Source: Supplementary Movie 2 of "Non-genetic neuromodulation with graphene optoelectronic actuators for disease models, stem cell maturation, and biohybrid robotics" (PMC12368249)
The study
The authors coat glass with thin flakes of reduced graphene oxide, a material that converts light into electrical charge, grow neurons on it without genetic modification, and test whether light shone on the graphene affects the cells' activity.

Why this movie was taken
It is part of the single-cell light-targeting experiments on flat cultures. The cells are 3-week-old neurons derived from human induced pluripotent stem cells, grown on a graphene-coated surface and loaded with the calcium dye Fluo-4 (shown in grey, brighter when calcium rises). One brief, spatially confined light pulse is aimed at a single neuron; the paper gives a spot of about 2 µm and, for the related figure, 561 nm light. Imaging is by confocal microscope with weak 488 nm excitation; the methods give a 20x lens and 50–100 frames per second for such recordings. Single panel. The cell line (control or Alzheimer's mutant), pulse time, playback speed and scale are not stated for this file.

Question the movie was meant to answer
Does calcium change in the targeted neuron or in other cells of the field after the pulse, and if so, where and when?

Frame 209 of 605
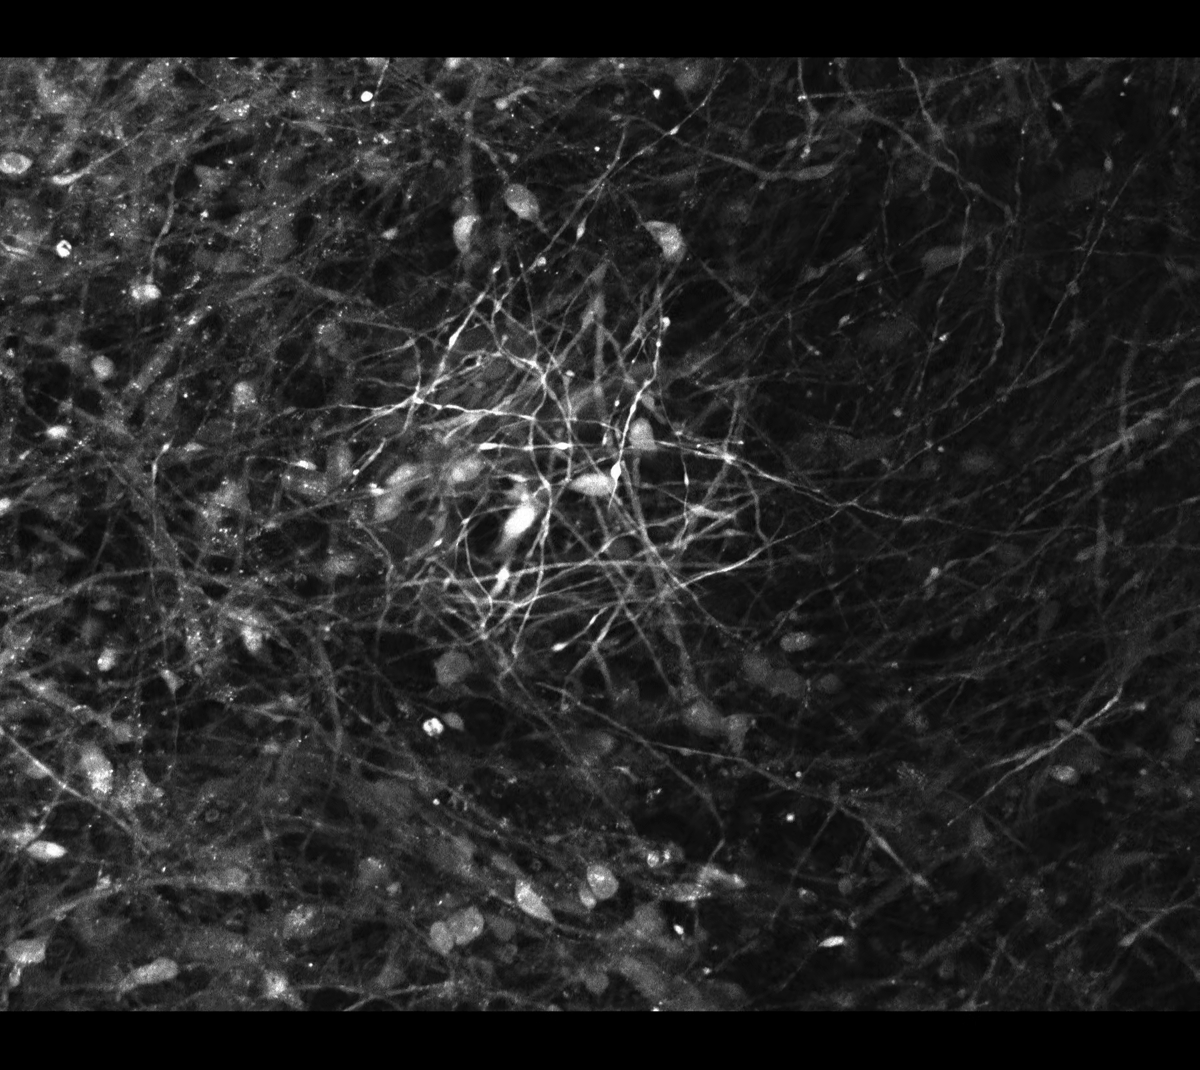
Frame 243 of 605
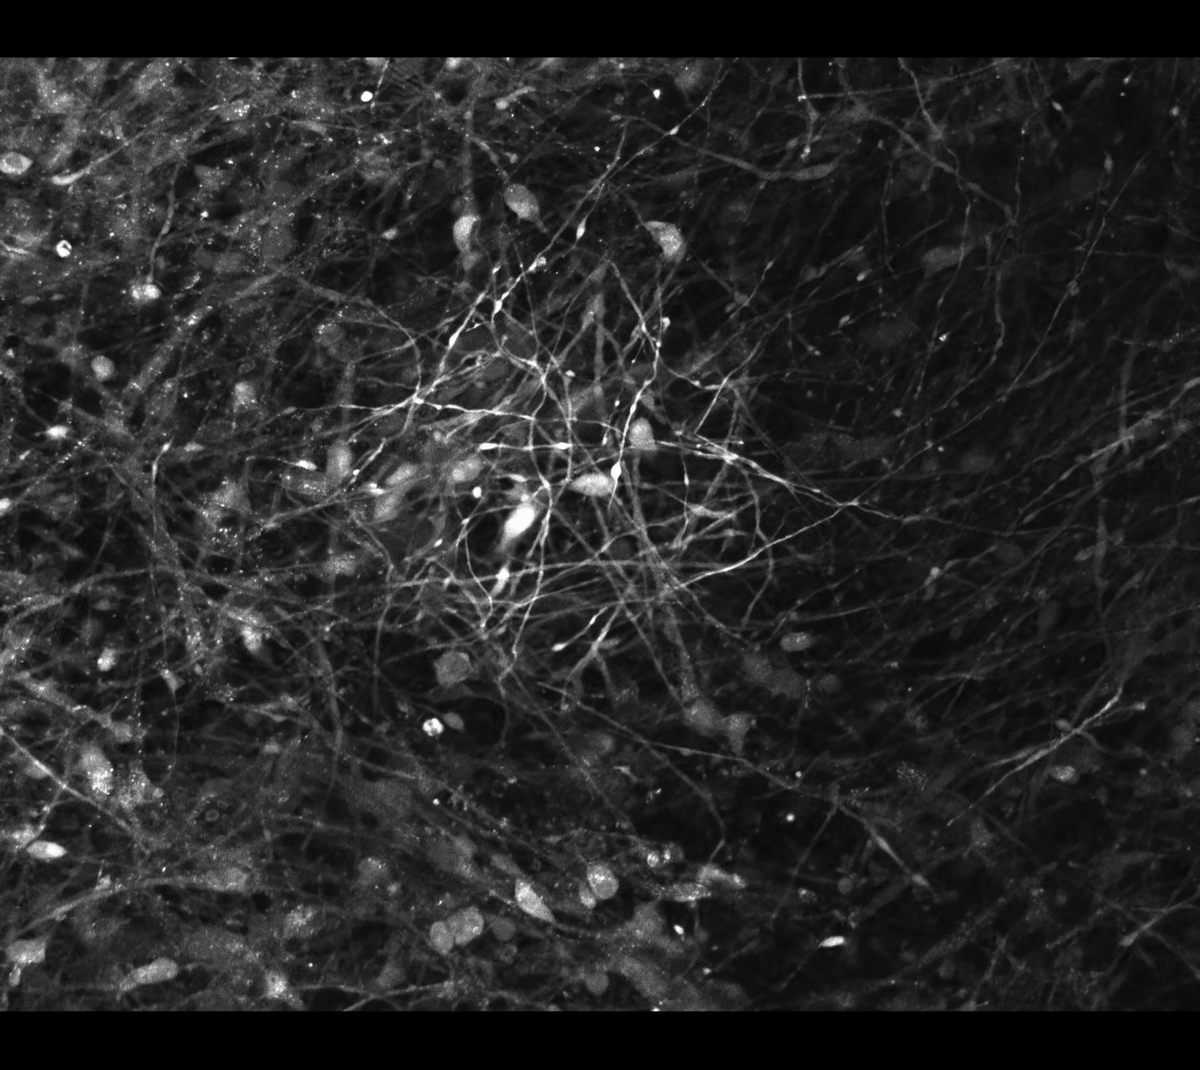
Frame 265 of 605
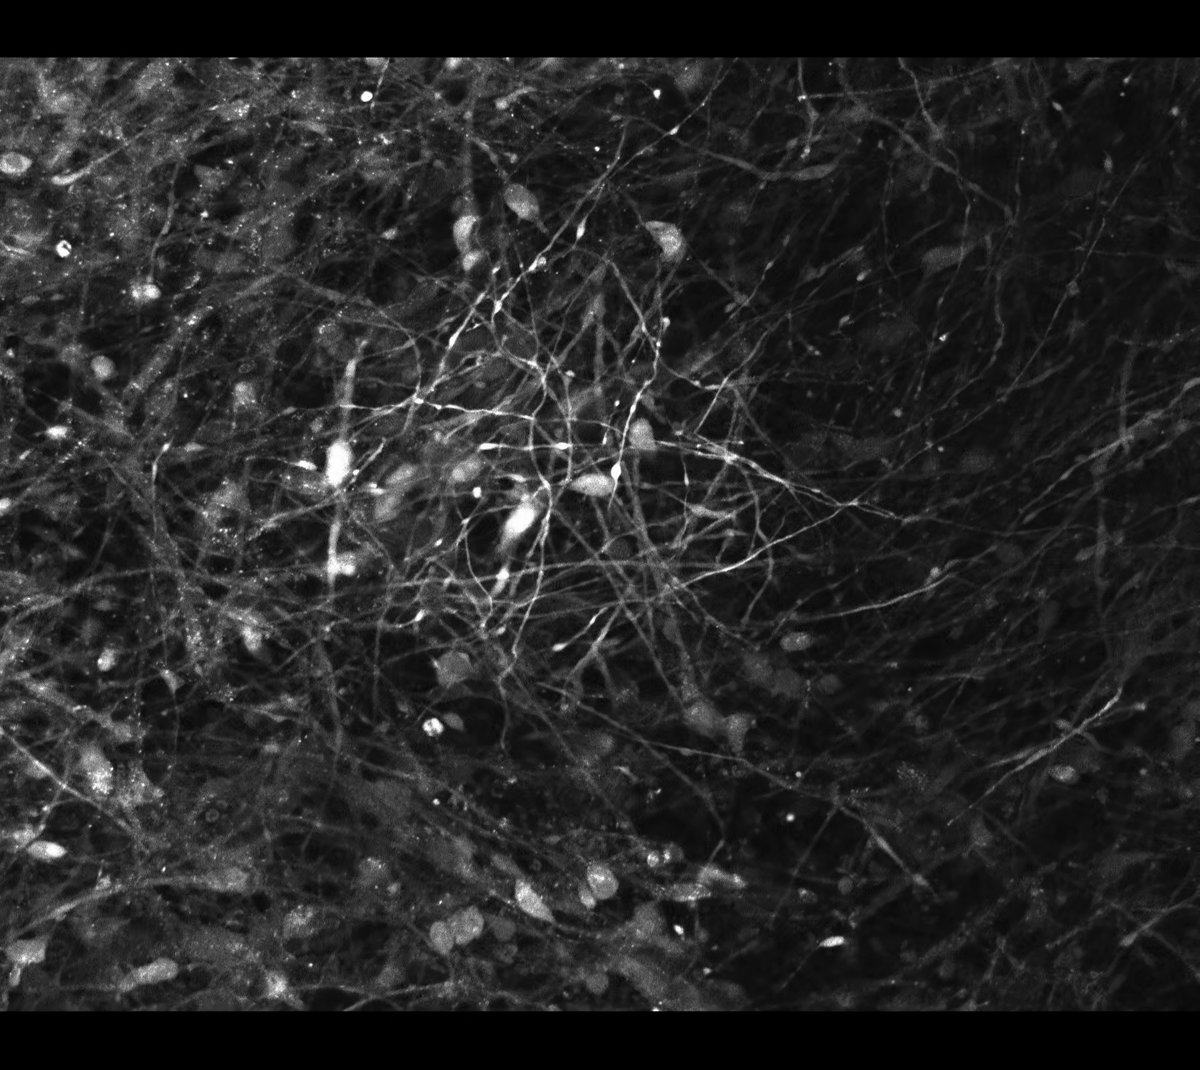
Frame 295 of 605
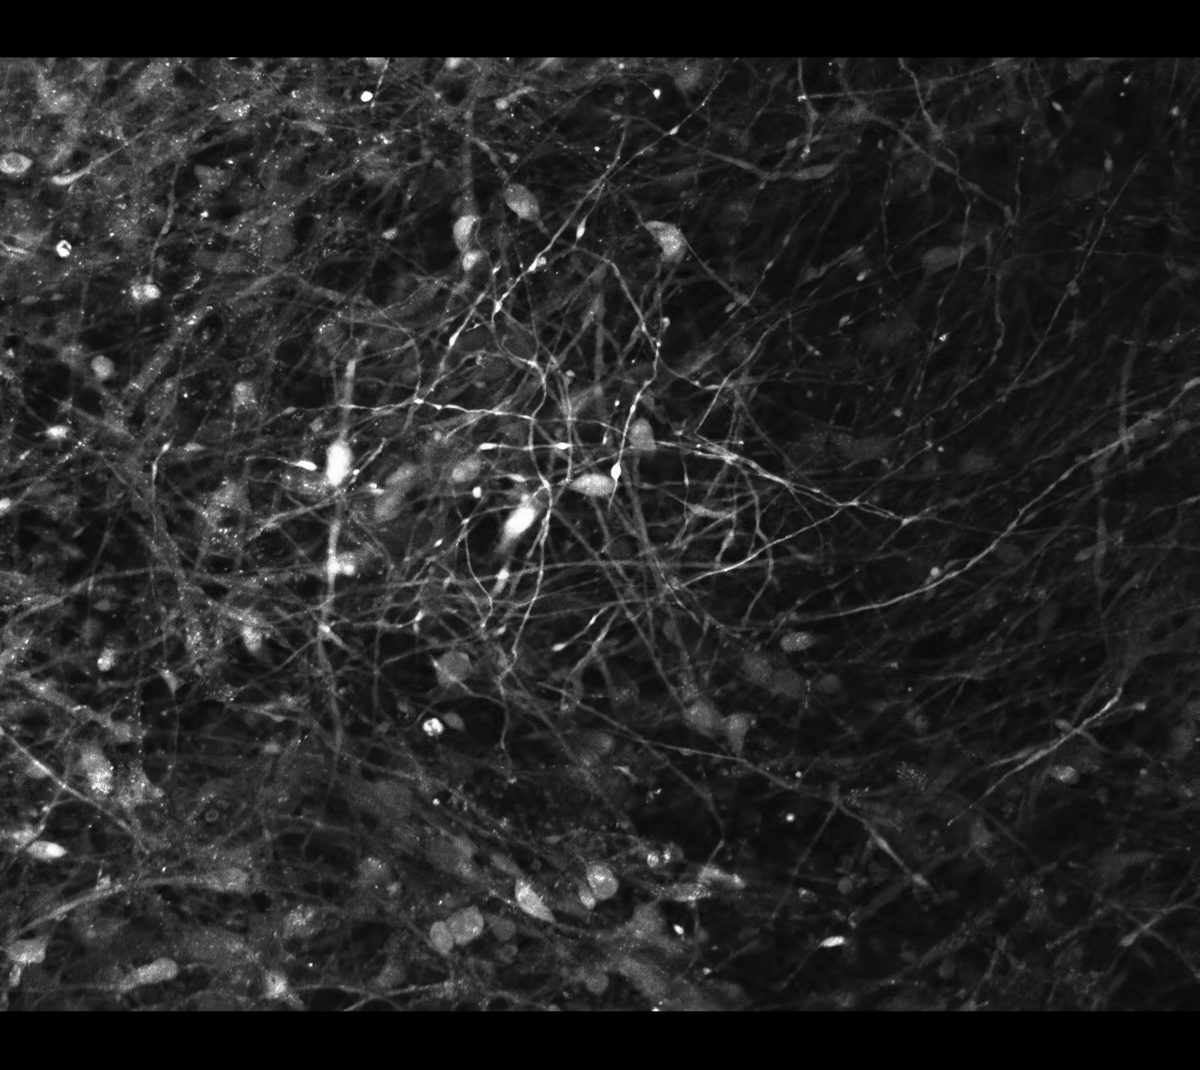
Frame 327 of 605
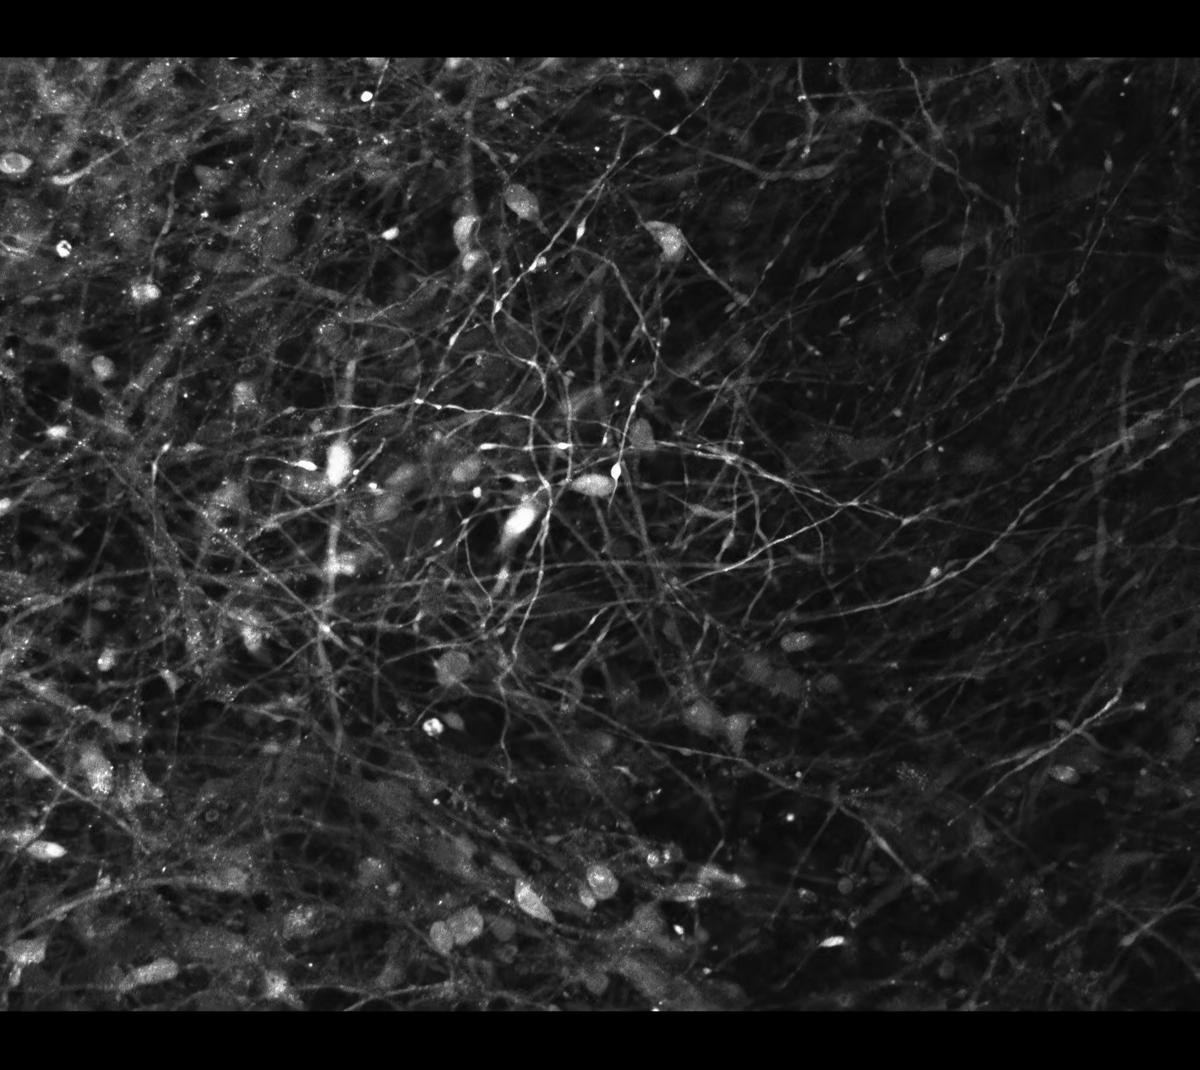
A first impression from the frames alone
One fibre carries a steady-speed calcium wave out of the zone while the main front slows. Seen: the fibre fills outward over about five soma lengths at a steady pace, about one soma length every 11 frames, several times faster than the rim then moves, while neighbouring fibres stay dim. Known: diffusion alone decelerates; regenerative store release can travel at constant speed, and action potentials are far faster. Inference: a second mode of spread, intracellular and self-renewing, may have been ignited by the diffusing signal. A slow regenerative wave over a long neurite is less familiar than spiking and could carry the response beyond the diffusive zone.

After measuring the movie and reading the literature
Steady slow calcium wave along one fibre
After one light pulse, the lit-up zone of cells slows as it grows, but in this one recording a single clearly traceable fibre at its edge carries a calcium rise outward at a steady, slow speed, several times faster than the zone's own edge; what drives it was not tested.

The cause of this wave is untested: there is no blocker, voltage recording, cell marker or injury dye, and scale and frame rate are not given. What follows is what one movie shows.

A single light pulse starts a zone of raised calcium that slows as it grows. Its radius follows the square root of time better than a straight line, and rim speed falls from about 3.0 to 0.64 px/frame, as a spreading chemical would behave, though no messenger is shown.

On the sparse right side one fibre behaves differently. Its front runs outward for 236 px, frames 232-284, at 4.39 px/frame (4.31-4.47), residual 0.64 frame, with no measurable slowing (end/start ratio 0.93, 0.83-1.09). The front does not broaden steadily, and the tissue alongside stays dark. It is about seven times faster than the rim at that time. Drift and codec effects do not explain it. The first reader's observation is confirmed for this stretch.

Several measurements narrow it. It is 1 of 13 traced tracks. The outer 75 px glowed before the front came and filled inward, so part of the five-soma-length path belongs to a second event or another fibre. Amplitude falls and the rise lengthens in the last 50 px. Nearer the zone, traces disagree (about 2.2 or 4.7 px/frame). Six other tracks beyond or at the rim also fill progressively, at 1.0-4.2 px/frame; one slows and for five the constancy cannot be judged. So neither 'one fibre only' nor 'a general second mode' is supported.

The best reading is a self-renewing calcium wave inside one process. Passive spread from the zone edge would slow visibly; spread dating from the pulse would be about four times too slow. Store release gives constant-speed fronts in a model (PMC6045568), at much higher speed. Calcium entry, perhaps injury-related, is the main rival because the light came through a MicroPoint module. An action potential is far too fast.

The paper maps activation times and describes spreading excitation, and its review file discusses the slowness, but in what I read it does not follow or measure a fibre wave. Fig. 5 was read by caption only. Other movies cannot test the fibre.

What remains new is one recorded case of a steady front leaving a slowing zone: a new case of a known kind, of moderate interest.

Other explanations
1. Injury- or depolarisation-driven calcium entry moving along the process, without store release: about 20%. FOR: the spot came through a MicroPoint module, known from general knowledge to be used for ablation too; slowing zone and long-lasting rise resemble wound responses. AGAINST: no visible damage to this fibre; not tested. It could itself be self-renewing, so it overlaps the best reading in behaviour and differs in source.
2. Outside messenger reaching successive points of a passive fibre: about 10%. AGAINST: dark flanks, front far ahead of the rim, about 7x its speed. Flow, or receptors on this fibre alone, not excluded.
3. Several fibres lit in turn: about 6% for the clean 236 px (one unbroken front), but quite likely for the outer 75 px.
4. Action potential: about 1%; it would fill the fibre within a frame or two at any plausible scale (established knowledge, inferred scale).
5. Artefact: about 3%; drift ≤0.05 px, codec refreshes near frames 197, 397, 597 lie outside the window.

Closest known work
Nearest opened: PMC6045568, a numerical model of store-release waves in a dendrite. Same: constant velocity and front shape. Differs: simulation, about 1 µm/ms, no surrounding slowing zone. What is left as new: one recorded example of a steady front leaving a slowing zone in human stem-cell-derived cultures.
PMC5640625 (opened): astrocyte waves, 22.6 µm/s proximal via gap junctions, 9.3 µm/s distal by ATP diffusion. Same: two modes; differs: fast mode is proximal and between cells.
PMC8706707 (opened): zebrafish radial glia, maximal 40-60 µm/s; spontaneous, between cells.
PMC3264548 (passages opened): calcium waves after laser axotomy in fly larvae; direct cut, soma signal, 3 frames/s.
PMC6274492 (passages opened): laser removal of one cultured neuron; excess power saturates calcium in neighbours; no fibre wave reported in passages read.
PMC4861979 and PMC13738708 (openings only): purinergic or injury calcium zones, no fibre.

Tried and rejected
Automated search for elongated late components was contaminated by crossings (it gave 4.99 px/frame, r 0.96 for the main track because it merged the inward-filling end), so hand-traced kymographs were used. One outward wave over the full length: rejected by the inward-filling end. Full-length fit of D rejected (r 0.945, steps). Positive claim that other tracks are also constant-speed: dropped, intervals too wide, and A slows. Right-sector rim speed at frames 225-295 came out -0.19 px/frame from sparse pixels and is not used; the all-direction value 0.64 is. Movie 3 component fits uninformative (|r| ≤ 0.43). A check ran out of memory.

